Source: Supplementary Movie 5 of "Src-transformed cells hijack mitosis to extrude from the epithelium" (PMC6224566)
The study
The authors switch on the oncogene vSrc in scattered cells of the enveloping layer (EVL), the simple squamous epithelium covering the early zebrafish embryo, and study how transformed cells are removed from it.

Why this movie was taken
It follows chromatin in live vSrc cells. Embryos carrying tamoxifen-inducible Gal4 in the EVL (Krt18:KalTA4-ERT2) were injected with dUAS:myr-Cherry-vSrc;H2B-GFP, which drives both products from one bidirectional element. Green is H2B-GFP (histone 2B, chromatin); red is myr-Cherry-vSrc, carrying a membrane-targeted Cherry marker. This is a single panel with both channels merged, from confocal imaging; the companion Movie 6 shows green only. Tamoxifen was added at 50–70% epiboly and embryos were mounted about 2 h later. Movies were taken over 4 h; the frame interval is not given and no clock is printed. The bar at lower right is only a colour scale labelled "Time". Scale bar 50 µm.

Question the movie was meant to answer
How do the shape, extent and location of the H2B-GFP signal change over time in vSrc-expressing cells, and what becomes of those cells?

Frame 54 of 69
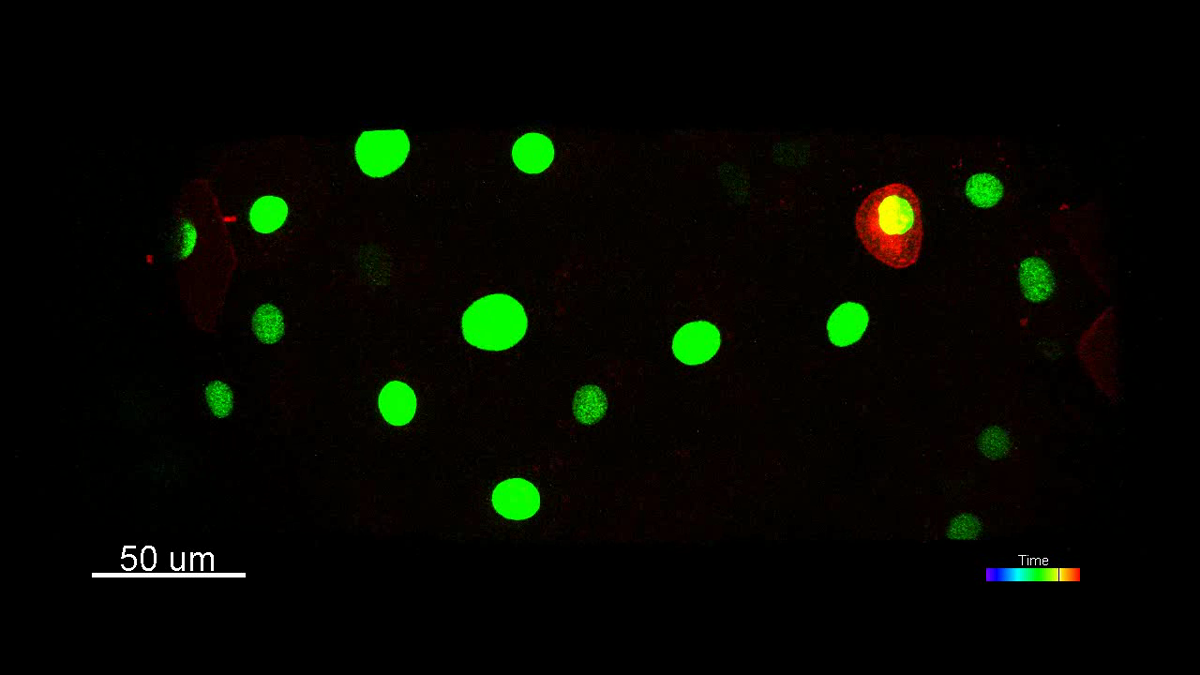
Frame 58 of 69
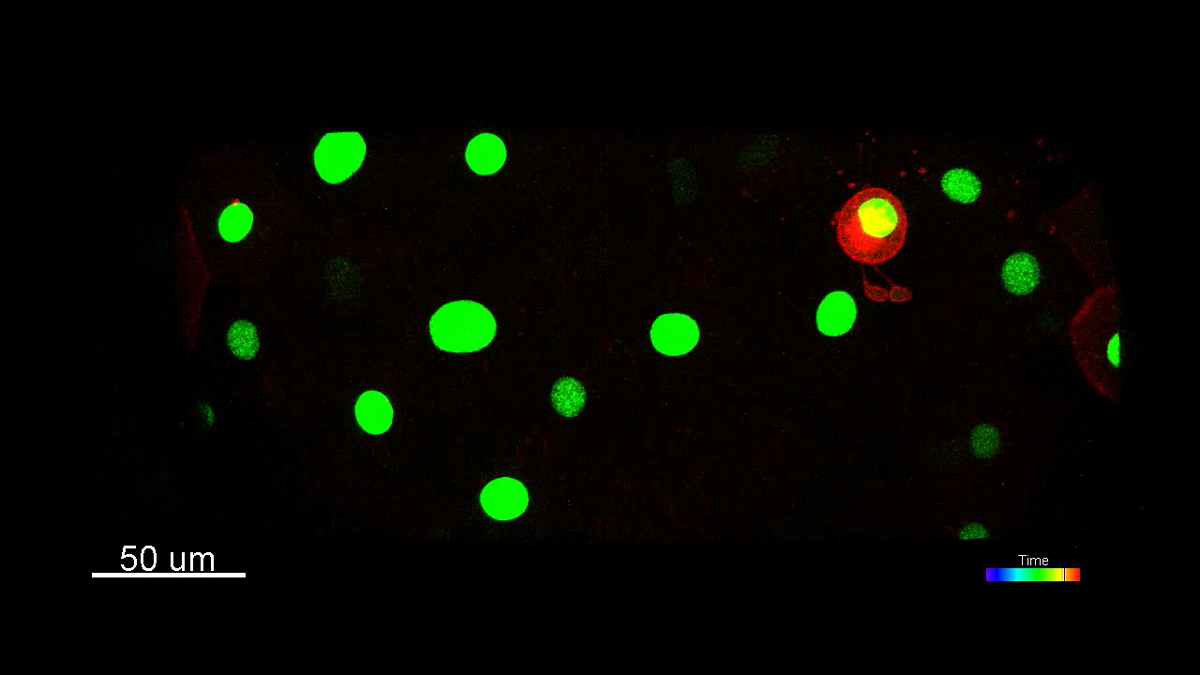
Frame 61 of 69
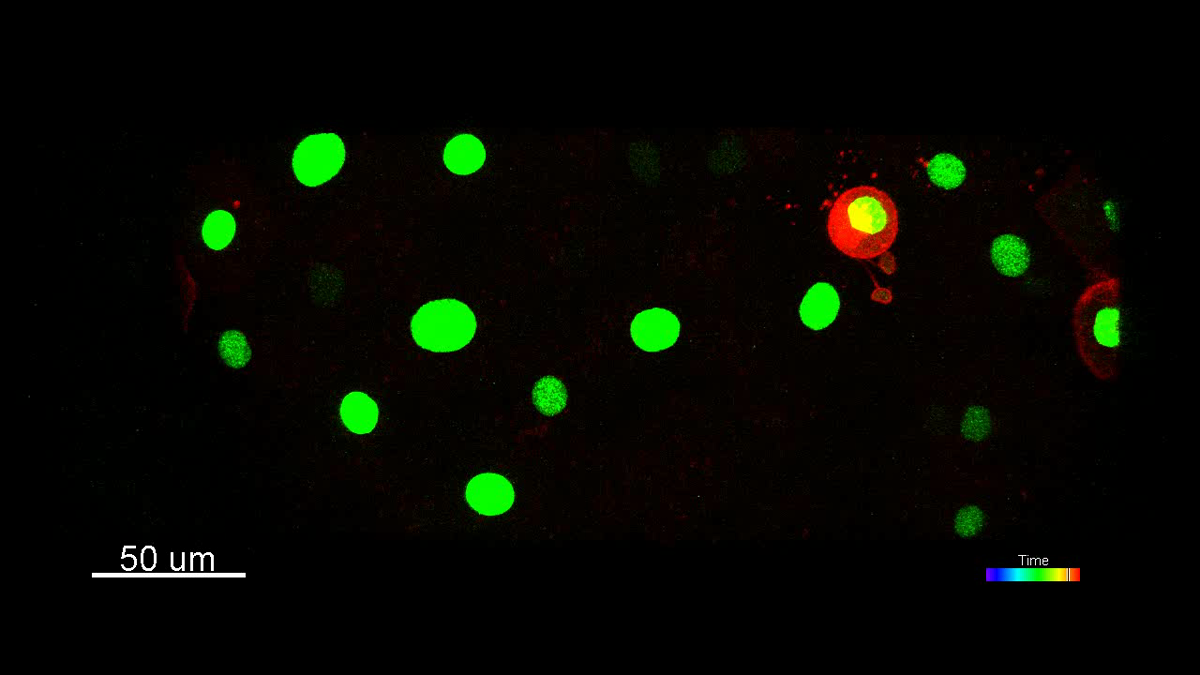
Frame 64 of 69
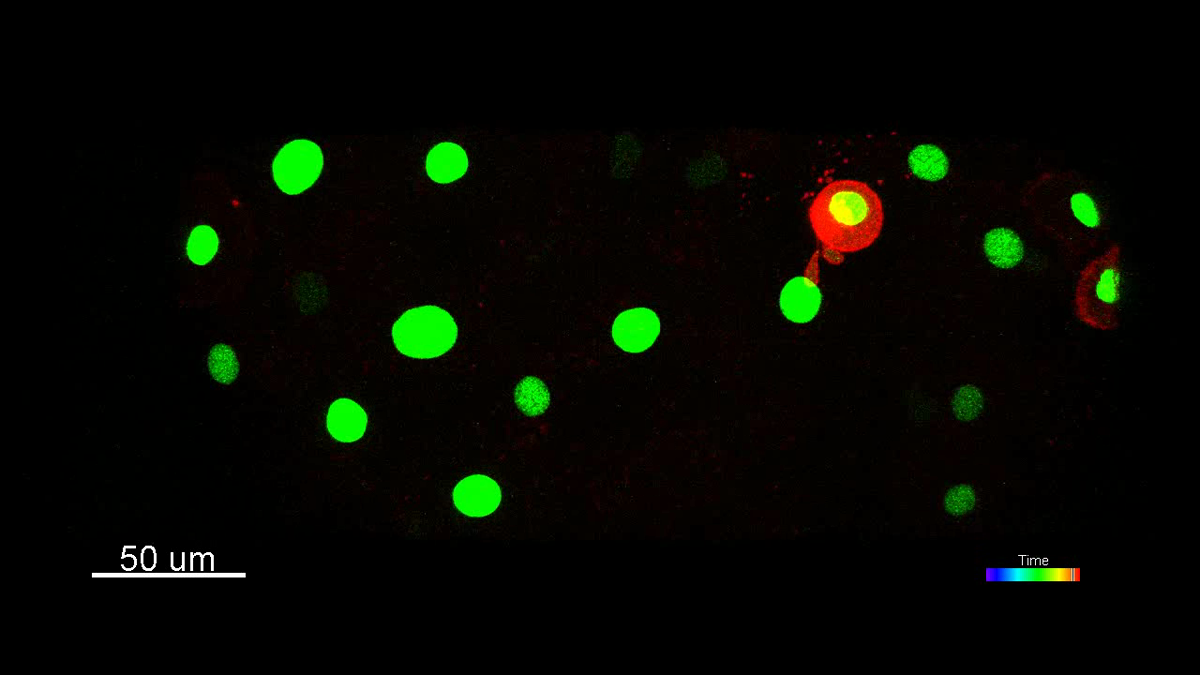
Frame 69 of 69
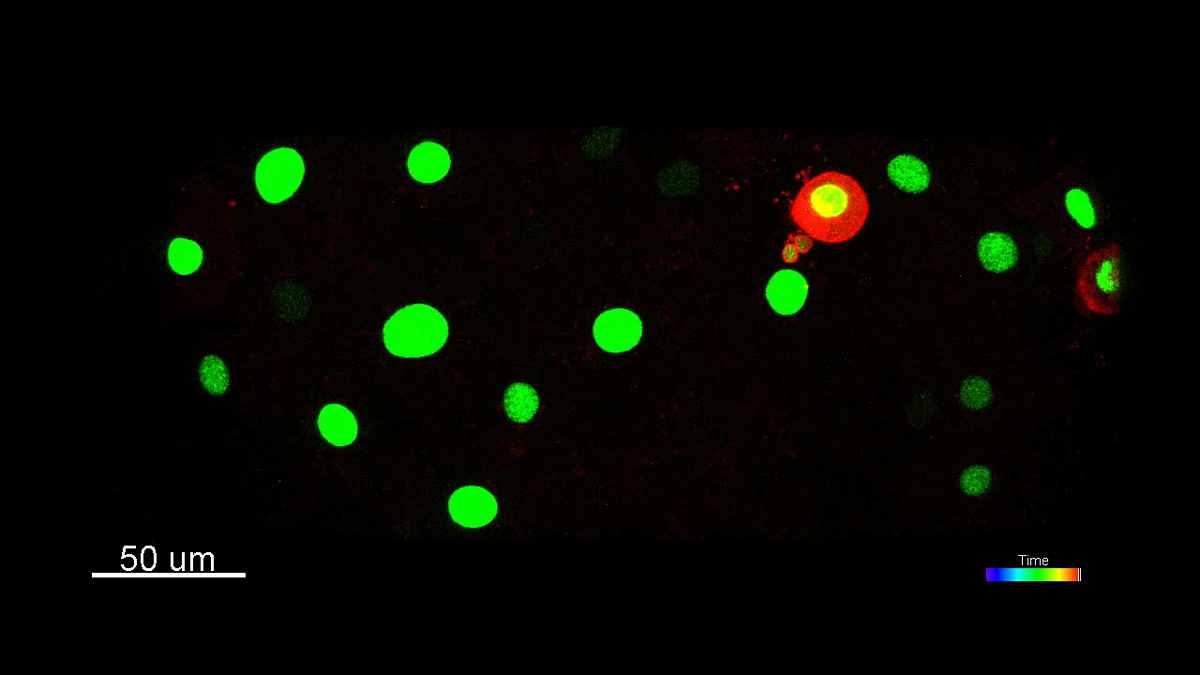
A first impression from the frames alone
H2B-GFP becomes concentrated in small membrane bodies outside a nucleus that stays whole. Seen: the lobes start nearly empty of H2B-GFP (55-58), turn grainy (59-64) and end as two compact bodies with H2B-GFP well above the cell's cytoplasm (67-69), while the main chromatin stays one mass of about 12-13 µm. Established: classical apoptosis usually condenses and fragments the main nucleus, and a passive lobe should carry only the cytoplasmic histone level. Inference: four explanations compete. Small chromatin pieces could be exported, histone could be trapped selectively, a slow early death could be under way, or the lobes could lose volume. The last is simple and untested: shrinking from about 8 to 5 µm in diameter would concentrate unchanged contents about fourfold if the lobes are roughly spherical, which is about the rise seen.

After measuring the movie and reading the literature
Histone builds up in an extruding cell's fragments
In one cancer-gene-expressing fish skin cell squeezed out of the skin layer, two small attached or shed pieces without a visible nucleus went from almost histone-free to brighter than the cell's own cytoplasm in roughly 45 minutes, more than their modest visible shrinkage would explain; why is untested.

One cell, two lobes, one recording: that is the whole sample. As this vSrc cell is squeezed out around frame 53, two small membrane-bounded lobes appear on thin tethers. They start nearly empty of H2B-GFP and fill over roughly 45 minutes, while the nucleus stays a single mass in the rounded cell.

The observation holds. The brighter lobe goes from 8 to 78 grey levels between frames 57 and 69, while parent cytoplasm moves from 16 to 21. Because the lobes change places, I also summed both: green rises 7.2-fold, red 1.3-fold. The green-only movie shows the same, and neighbouring nuclei exclude a gain change.

The reader's fourfold concentration by shrinking from 8 to 5 µm is not found, but some shrinkage is real: summed outline area falls by up to 28%, part of it masking, and the green-filled area falls too. If the same in all directions, this concentrates contents less than twofold, too little for an end level 3.7 times the parent cytoplasm. Thickness is invisible in a projection, so a flat lobe rounding up may explain part of the early rise. The grains are mostly noise: late pixel variation matches evenly labelled nuclei, which argues against chromatin pieces. No DNA dye was used.

The cause is untested. My best guess is that the lobes act as small cytoplasts, making histone that has no nucleus to enter. Before saturation, the nucleus gained the equivalent of 1.6-2.8 grey levels per frame spread over the cell; the brighter lobe gained 2.2 per frame early on. Cytoplasts are known to keep making protein. Against this, the summed signal nearly stalls between frames 61 and 65, the late rise is 5-8 times the predicted rate, and the one small Anillin-GFP body followed in Movie 4 stays bright but does not steadily rise. Leaked histone entering through tethers, rounding up, or early death of the lobes remain open. Supplementary Fig. 2B does not resolve such lobes, so it cannot exclude their death.

The paper pictures the lobes green in Fig. 3e at 0:24 and 0:58 without comment; its text mentions only leakage into cytoplasm. What is new is the measurement, not a mechanism. I found no report of this build-up in extrusion fragments. Photoconverting H2B in the parent before extrusion would separate synthesis from inflow; a cytosolic red protein, DNA dye and z-stacks would test compaction and chromatin.

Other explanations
(1) Rounding up or shrinkage of unchanged contents: about 25% alone, likely as a contributor. For: outline area falls by up to 28%, a thin early lobe is under-read by a confocal section, red rises 1.3-1.9x. Against: visible shrinkage gives under 2x, but the lobe ends 3.7x above cytoplasm. Thickness is unmeasured, and the red membrane tag is not an inert volume marker. (2) Leaked H2B-GFP flowing in through tethers and binding there: about 20%. For: tethers seen f57-61, leaky nucleus in the paper, H2B is basic. Against: the steepest rise comes when no clear tether is resolved. (3) Early death of the fragments, with compaction or green autofluorescence: about 10%. For: late acceleration, shrinkage. Against: the authors report caspase-3-negative vSrc cells; Supplementary Fig. 2B shows little overlap at low magnification but does not resolve such lobes. (4) Exported chromatin pieces: about 5%. Against: even filling, no travelling punctum, one whole nucleus; no DNA dye. (5) Bleed-through or gain change: under 2%.

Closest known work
PMC6224566 (opened, source; nearest): pictures these very lobes green and reports histone leakage to cytoplasm. New here: the measured rise, its excess over red and over parent cytoplasm, and the even filling. PMC2010838 (opened): enucleated hepatoma cytoplasts keep making protein; same principle, but bulk, in vitro, no histone. PMC12540046 (opened): blebbisomes, nucleus-free organelle-bearing fragments with autonomous metabolism; no histone build-up. PMC7502055 (abstract only): fates of H2B-GFP micronuclei including extrusion; chromosome fragments, which this does not resemble.

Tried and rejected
Bleed-through and gain change or bleaching: rejected. Shrinkage from 8 to 5 um: not found, though up to 28% area loss was. Chromatin grains: CV is like evenly labelled nuclei. Following each lobe separately through f62-64: not reliable, so both were summed. Automatic Movie 4 tracking failed and was replaced by hand-placed spots. In Movie 4 the large lobe reads 23-49, then 79.5 at f79 where a local bright patch is seen; not counted as a repeat. Low-threshold nuclear areas after f51 include cytoplasm and were not used. Searches 25-28, 32-34, 37 found no report of histone build-up in extrusion fragments; they match titles and abstracts only.

